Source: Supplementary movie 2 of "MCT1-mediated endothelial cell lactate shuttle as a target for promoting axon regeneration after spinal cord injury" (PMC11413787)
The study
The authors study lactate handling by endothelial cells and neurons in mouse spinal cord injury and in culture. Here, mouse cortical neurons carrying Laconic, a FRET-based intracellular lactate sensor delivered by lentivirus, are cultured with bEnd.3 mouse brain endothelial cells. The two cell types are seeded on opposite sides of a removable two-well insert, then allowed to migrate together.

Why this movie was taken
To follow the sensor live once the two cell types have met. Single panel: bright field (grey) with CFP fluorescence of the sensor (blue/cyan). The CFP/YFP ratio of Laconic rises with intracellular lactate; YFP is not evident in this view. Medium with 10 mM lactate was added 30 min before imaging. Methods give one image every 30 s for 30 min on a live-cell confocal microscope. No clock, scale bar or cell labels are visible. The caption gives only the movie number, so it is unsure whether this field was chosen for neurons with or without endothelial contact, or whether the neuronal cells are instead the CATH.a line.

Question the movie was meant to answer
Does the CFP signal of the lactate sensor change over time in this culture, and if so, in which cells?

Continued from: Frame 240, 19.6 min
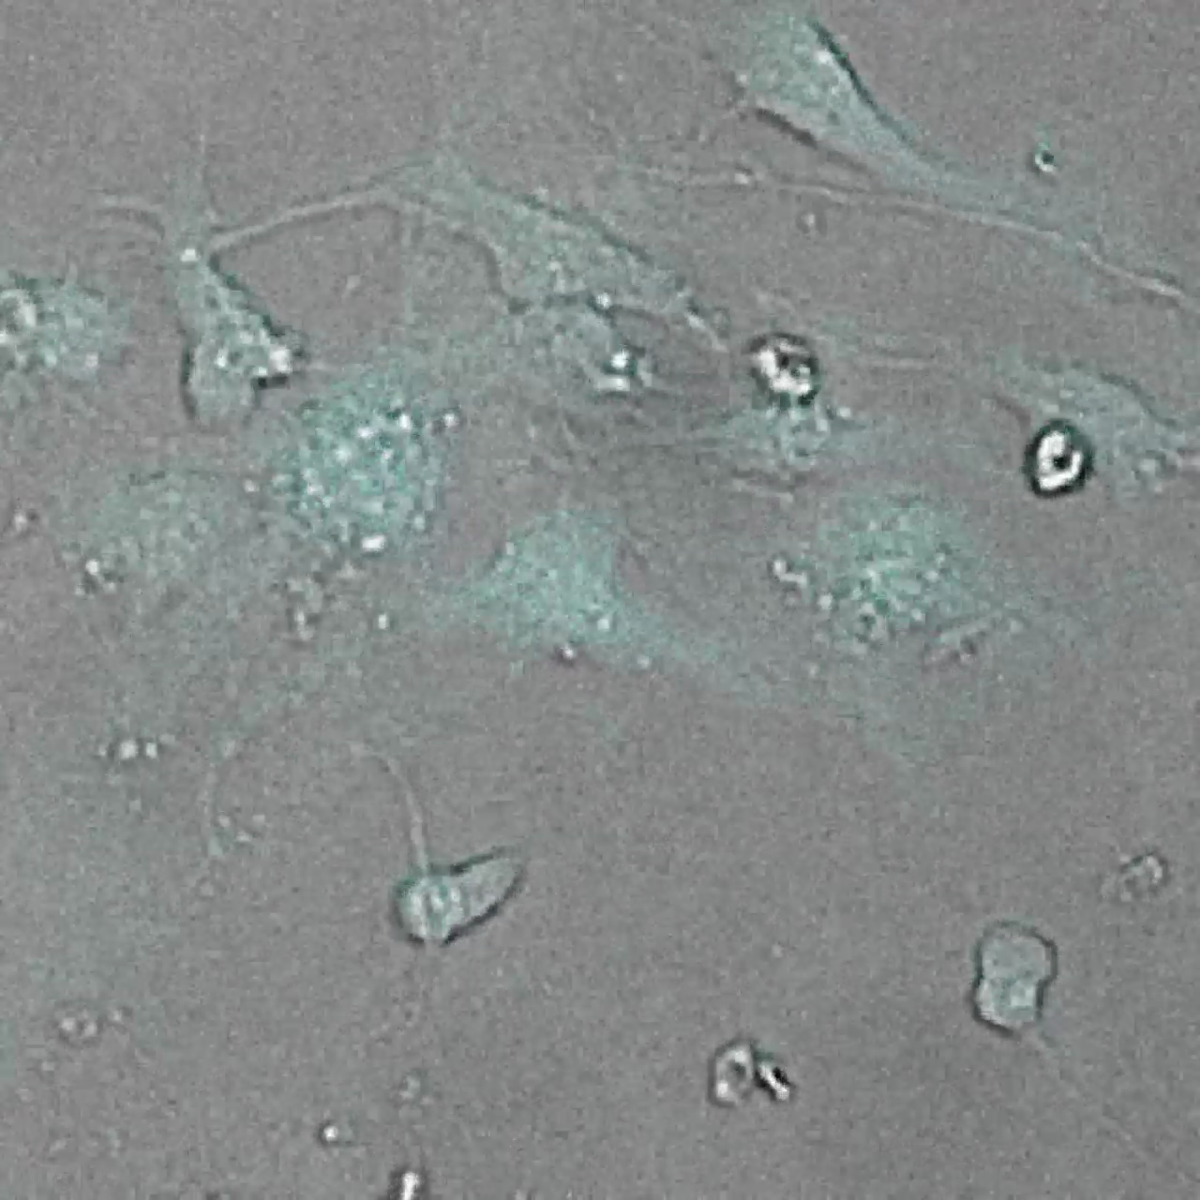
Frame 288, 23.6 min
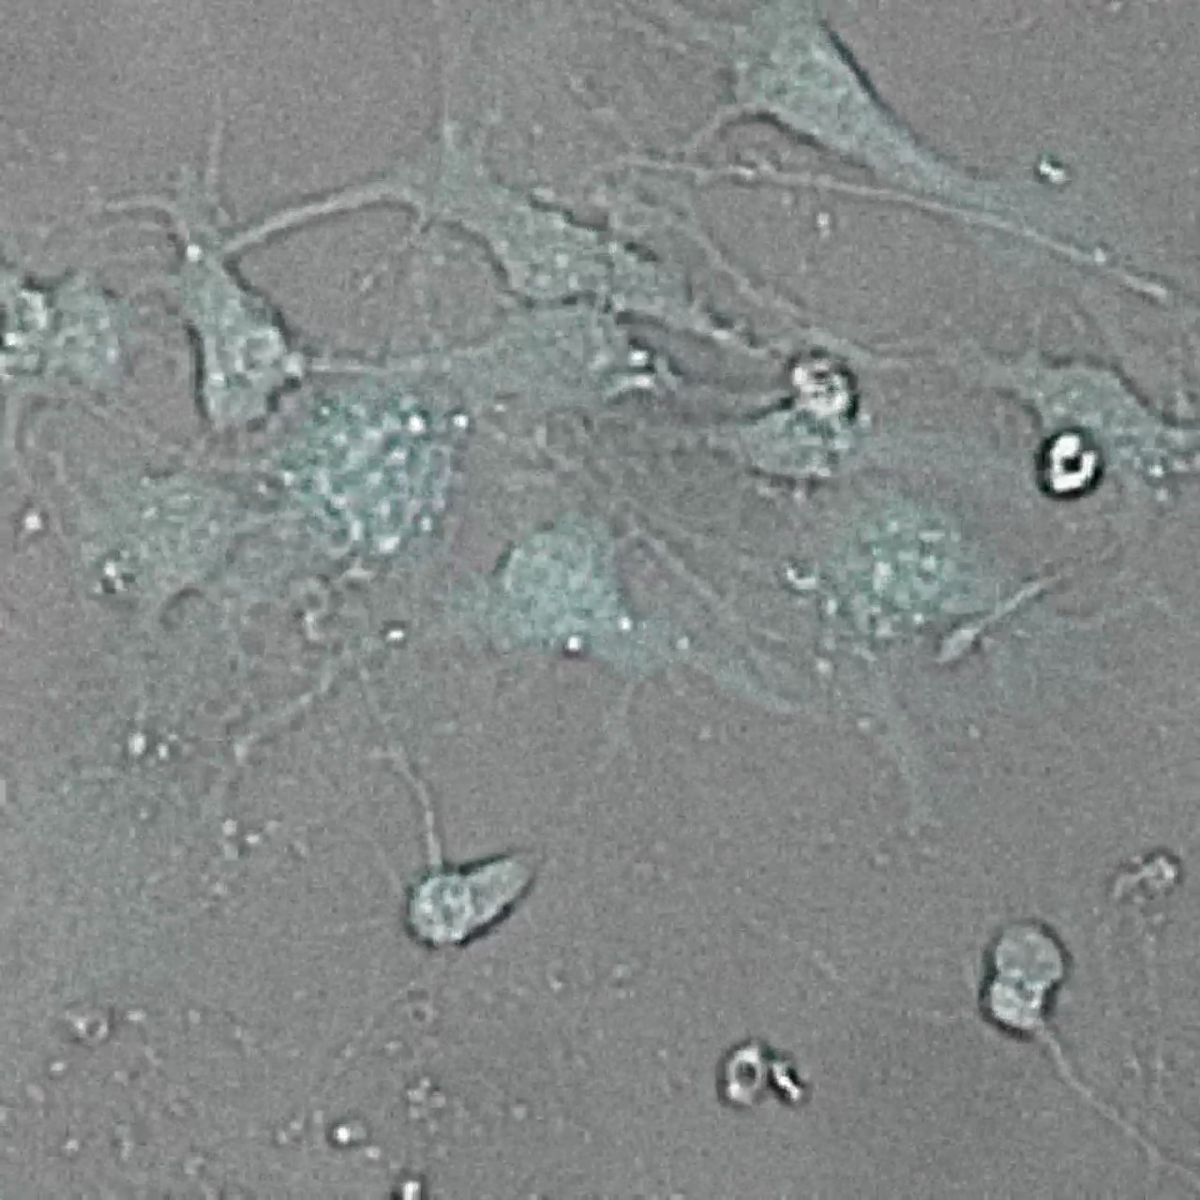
The neurons and spread cells lose CFP together. By the end of the interval it is about a fifth to a third lower than at its start in the spread cells and in both neuron-like somata. Falling lactate would lower Laconic's CFP, but so would bleaching or a sensor signal leaving the focal plane, and without YFP these cannot be separated. Because neurons and spread cells fall together, there is no cell-specific response.

The thin connections survived the period of poor contrast. The right-hand neuron's long neurite is traceable again, and fine processes return across the culture within a few minutes, too widely and too synchronously for regrowth. They lie where dark processes lay earlier, so they had not retracted. The left-hand neuron's ascending neurite traces close to the spread cells, although a contact there cannot be confirmed.

The edge cell is joined to the group by two links, the upper strand and a thin process from its lower flank, so the large gap is bridged on both sides. The granular rounded cell shifts slightly relative to its spread neighbour and regains a smoother outline, making rotation or focus likelier than progressive blebbing.

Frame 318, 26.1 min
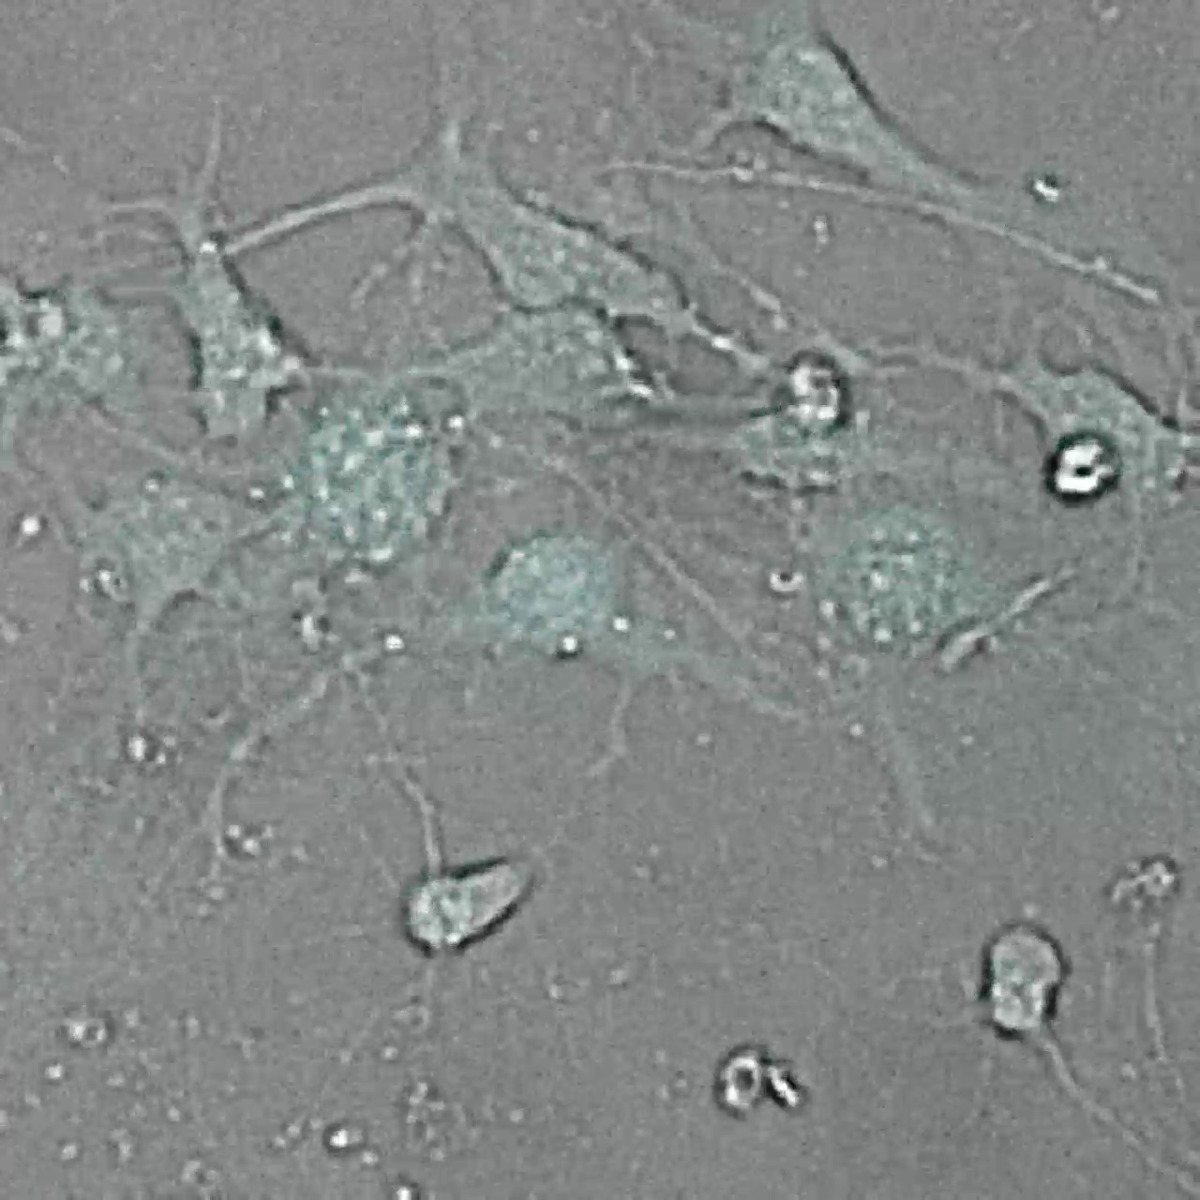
The neurons and spread cells lose more CFP together, and it does not come back within the interval. Much of the loss comes in one step between consecutive images at about 25 minutes, when most cells pale at once, the right-hand neuron-like soma strongly. Lactate flux in separate cells would hardly be so synchronous, so focus, bleaching or detection are likelier for the step; a slower shared lactate decline beneath it cannot be excluded.

As thin structures sharpen, the spread cells show tapered, branching processes, several extending toward the neuron-like cells. In other cultures, bEnd.3 cells usually form flat sheets, so this shape makes glia or neural-line cells plausible for at least some of them, though brain endothelial lines can also carry flat, elongated projections (PMC6542060) and sparse cells can elongate. The left-hand neuron's ascending neurite reaches the base of these processes, but a contact remains unproven.

A rounded clear space is again visible beneath the edge cell's lower link, near where the earlier one closed. The edge cell's lower flank becomes more pointed and its base more ragged, probably modest margin remodelling; its upper strand holds.

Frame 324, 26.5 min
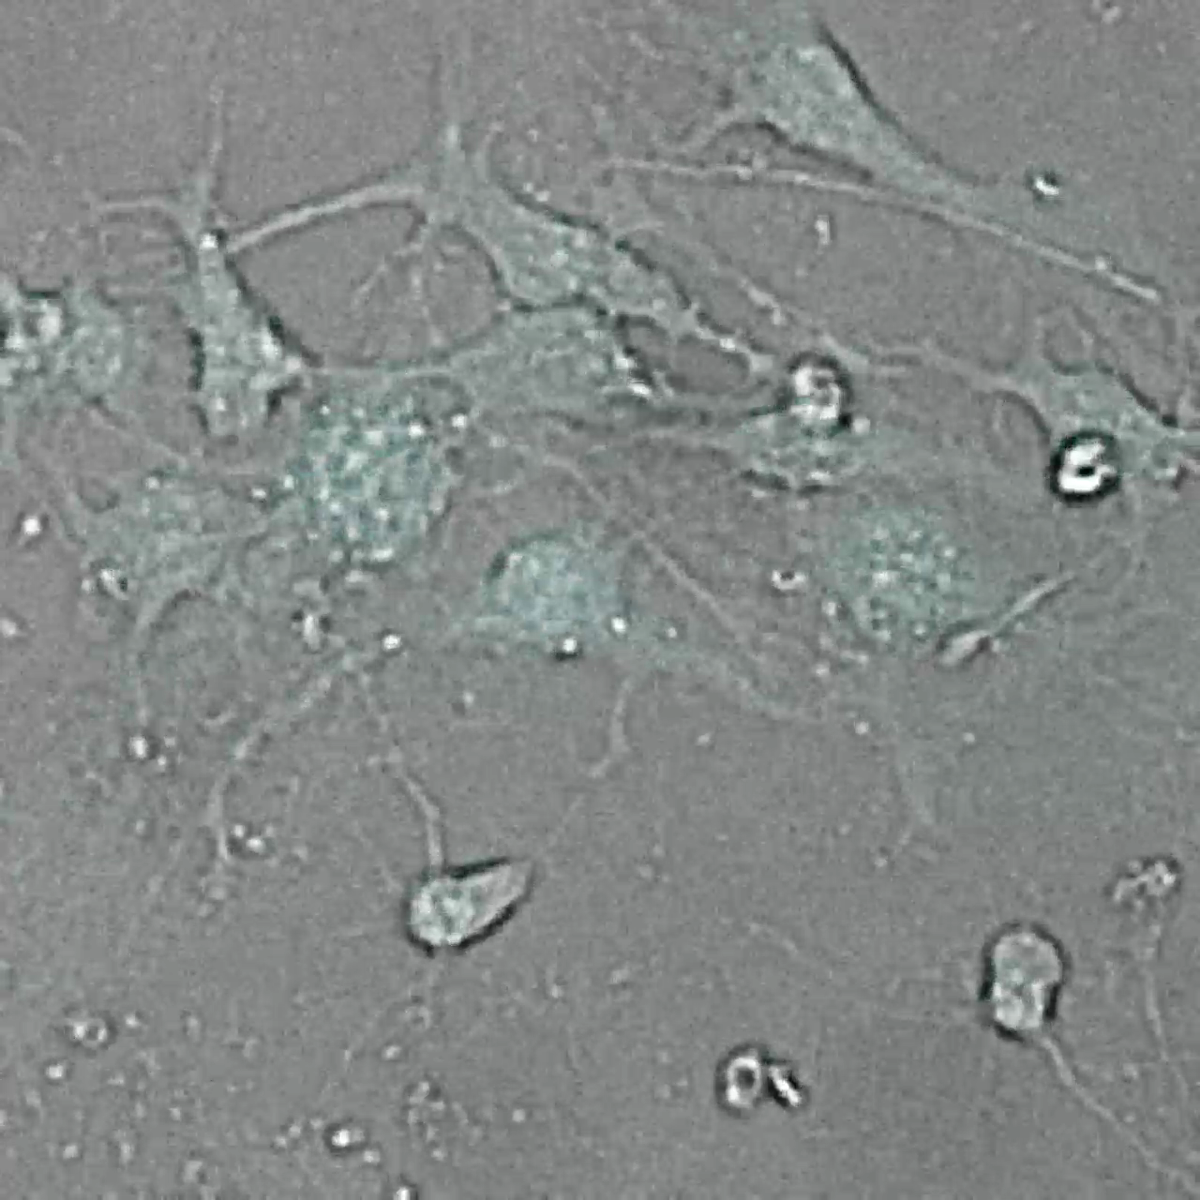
The neurons and spread cells hold the same, now paler, sensor state from one acquired image to the next: CFP stays in the same spread cells and both neuron-like somata, with no change beyond flicker. A single 30-second step is too short to test slow lactate turnover, but it shows no abrupt shift in any cell.

The cells' connections are easier to read as thin structures sharpen. The edge cell's lower link traces continuously to its neighbour, supporting a gap bridged on both sides. The right-hand neuron keeps its two lobes and its long neurite, with faint finer processes around the soma. The slender process below the compact bright cell ends in a small hook pointing toward the left-hand neuron's tapered tip.

The rod beside the granular spread cell keeps its swollen end and tapering tail. A rounded body sat at the same place at the start of the recording, so it is probably a lasting cell process with a bulbous tip, or an attached fragment; its stable position argues against active extension.

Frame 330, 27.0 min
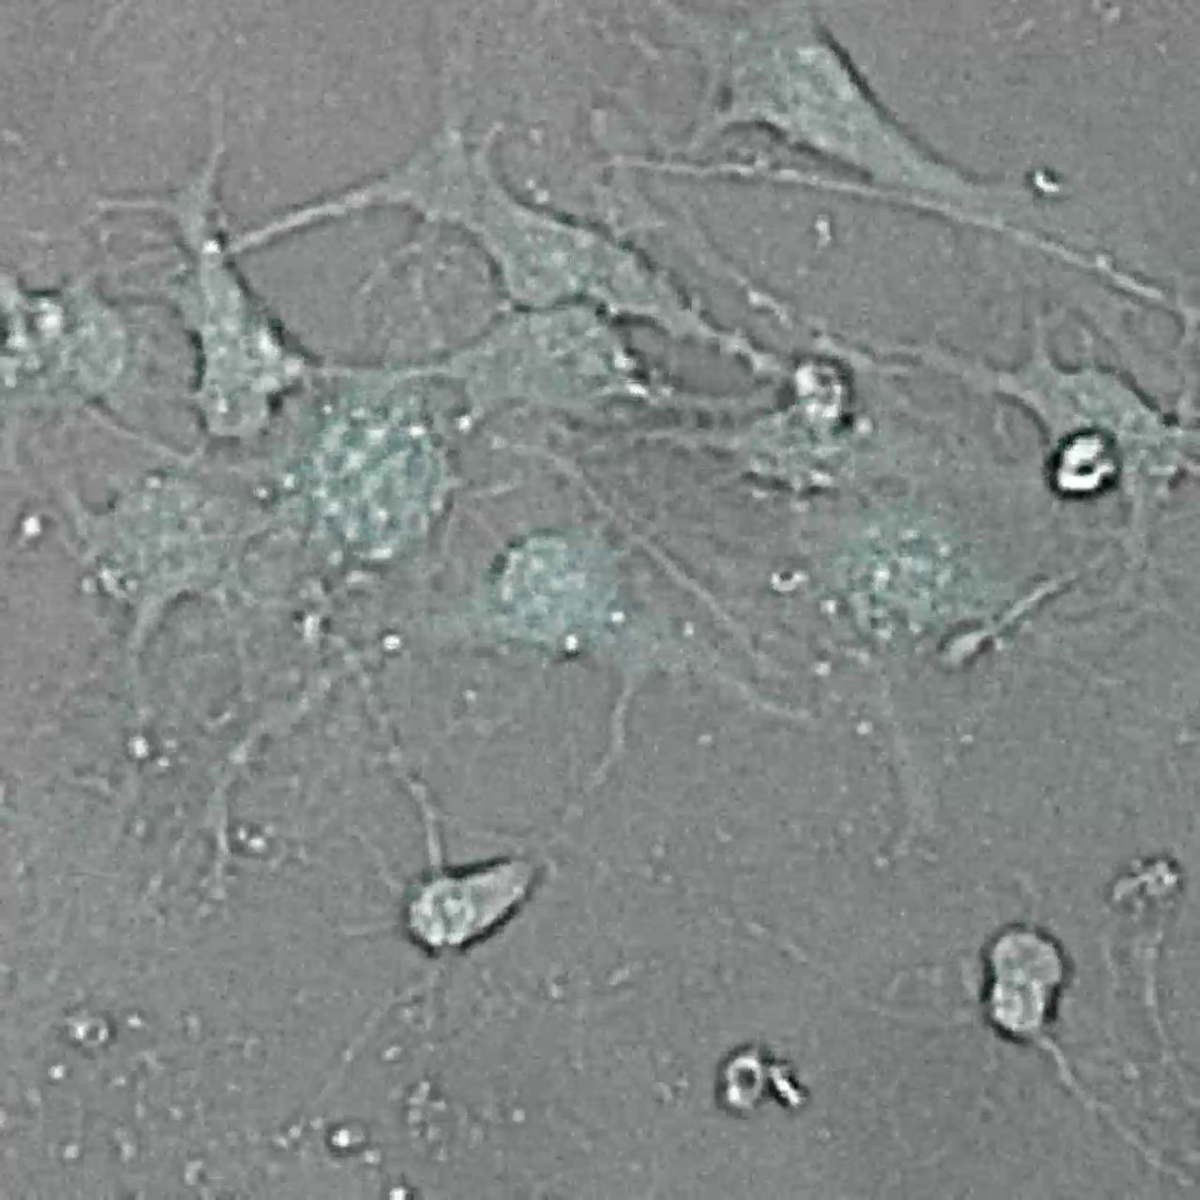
The neurons and spread cells keep their sensor state: CFP stays in the same spread cells and both neuron-like somata, with no directional change in any of them. Half a minute cannot separate balanced lactate fluxes from a near-saturated sensor.

The left-hand neuron and the compact bright cell may be linked. The slender process below that cell, which seemed to end in a small hook, now traces straighter and further, as a faint beaded line toward the neuron's tapered tip. A neurite ran from that tip along much the same path at about 5 to 7 minutes, so this is probably the same neurite returning to view, perhaps with a small change of shape, and it may belong to the neuron. Touch is not resolved, and proximity alone shows no lactate transfer.

The rod's bulb and tail hold their position, again arguing against active extension. The edge cell keeps both links across the gap, so those attachments are stable on this timescale.

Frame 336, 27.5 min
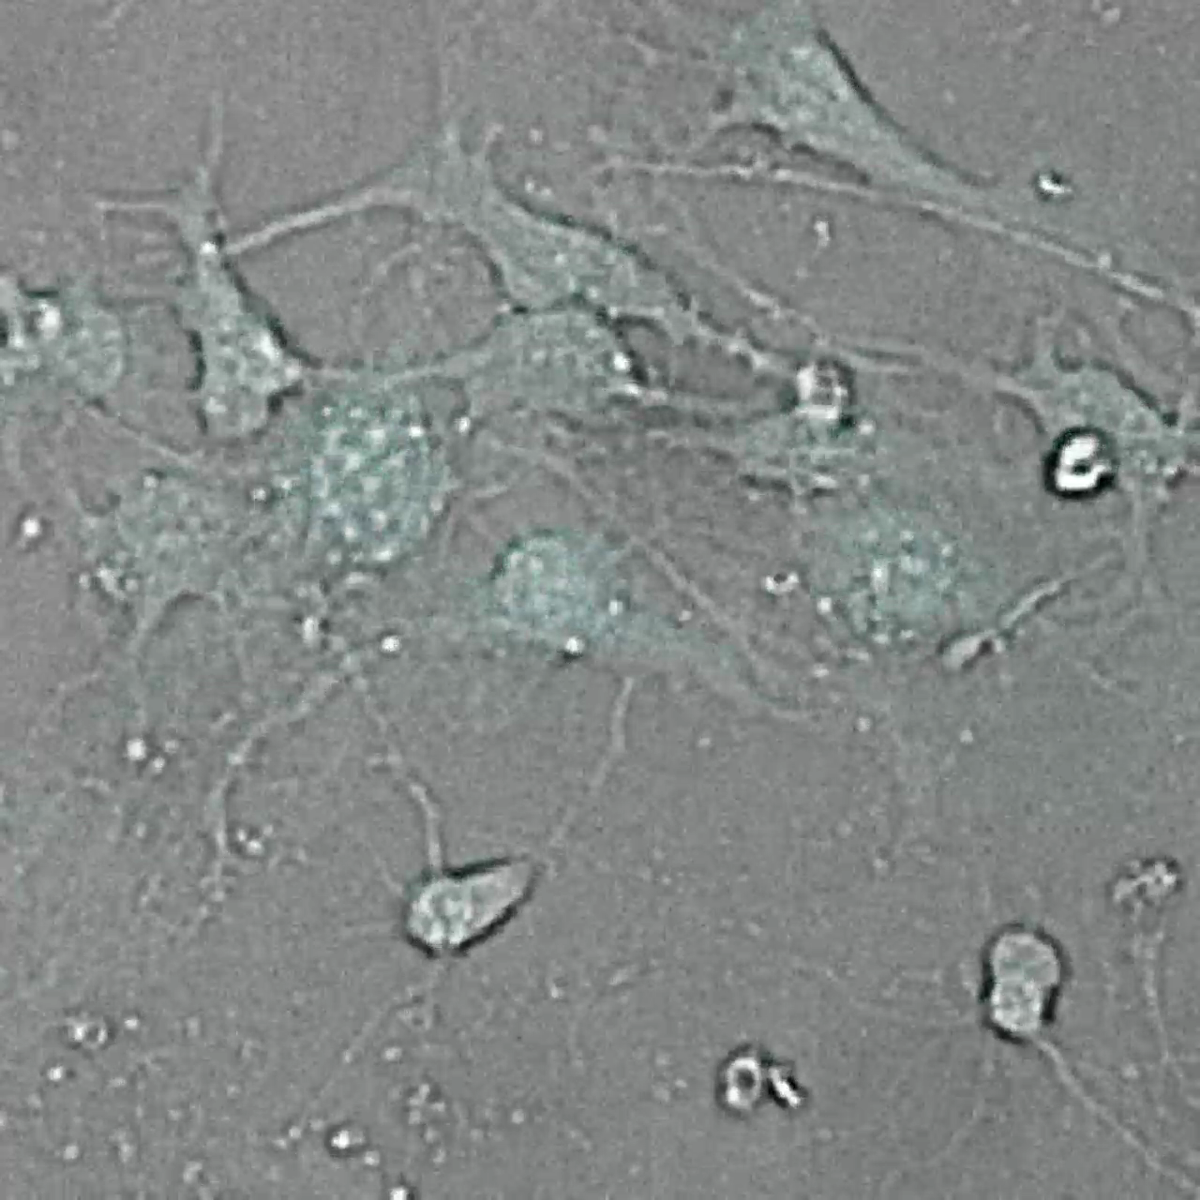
The neurons and spread cells keep the same sensor state, with CFP in the same cells and neither neuron-like soma brightening. In the granular spread cell near the rod, some refractile granules change arrangement between two images half a minute apart. Lysosomes and endosomes typically move micrometres along microtubules in that time, so transport is plausible, but a small focus shift could also bring different granules into view.

The rod's bulb narrows slightly and its tail looks wavier while its ends stay roughly in place; it may be flexible, but the difference is small and shows no extension.

The process between the compact bright cell and the left-hand neuron now traces as a more continuous line to the neuron's tapered tip. This strengthens the case for a lasting neurite spanning most of the distance between them; contact and lactate transfer remain unproven. In the large gap beside the edge cell, fine strands from the neighbour's margin are starting to form a curved outline.

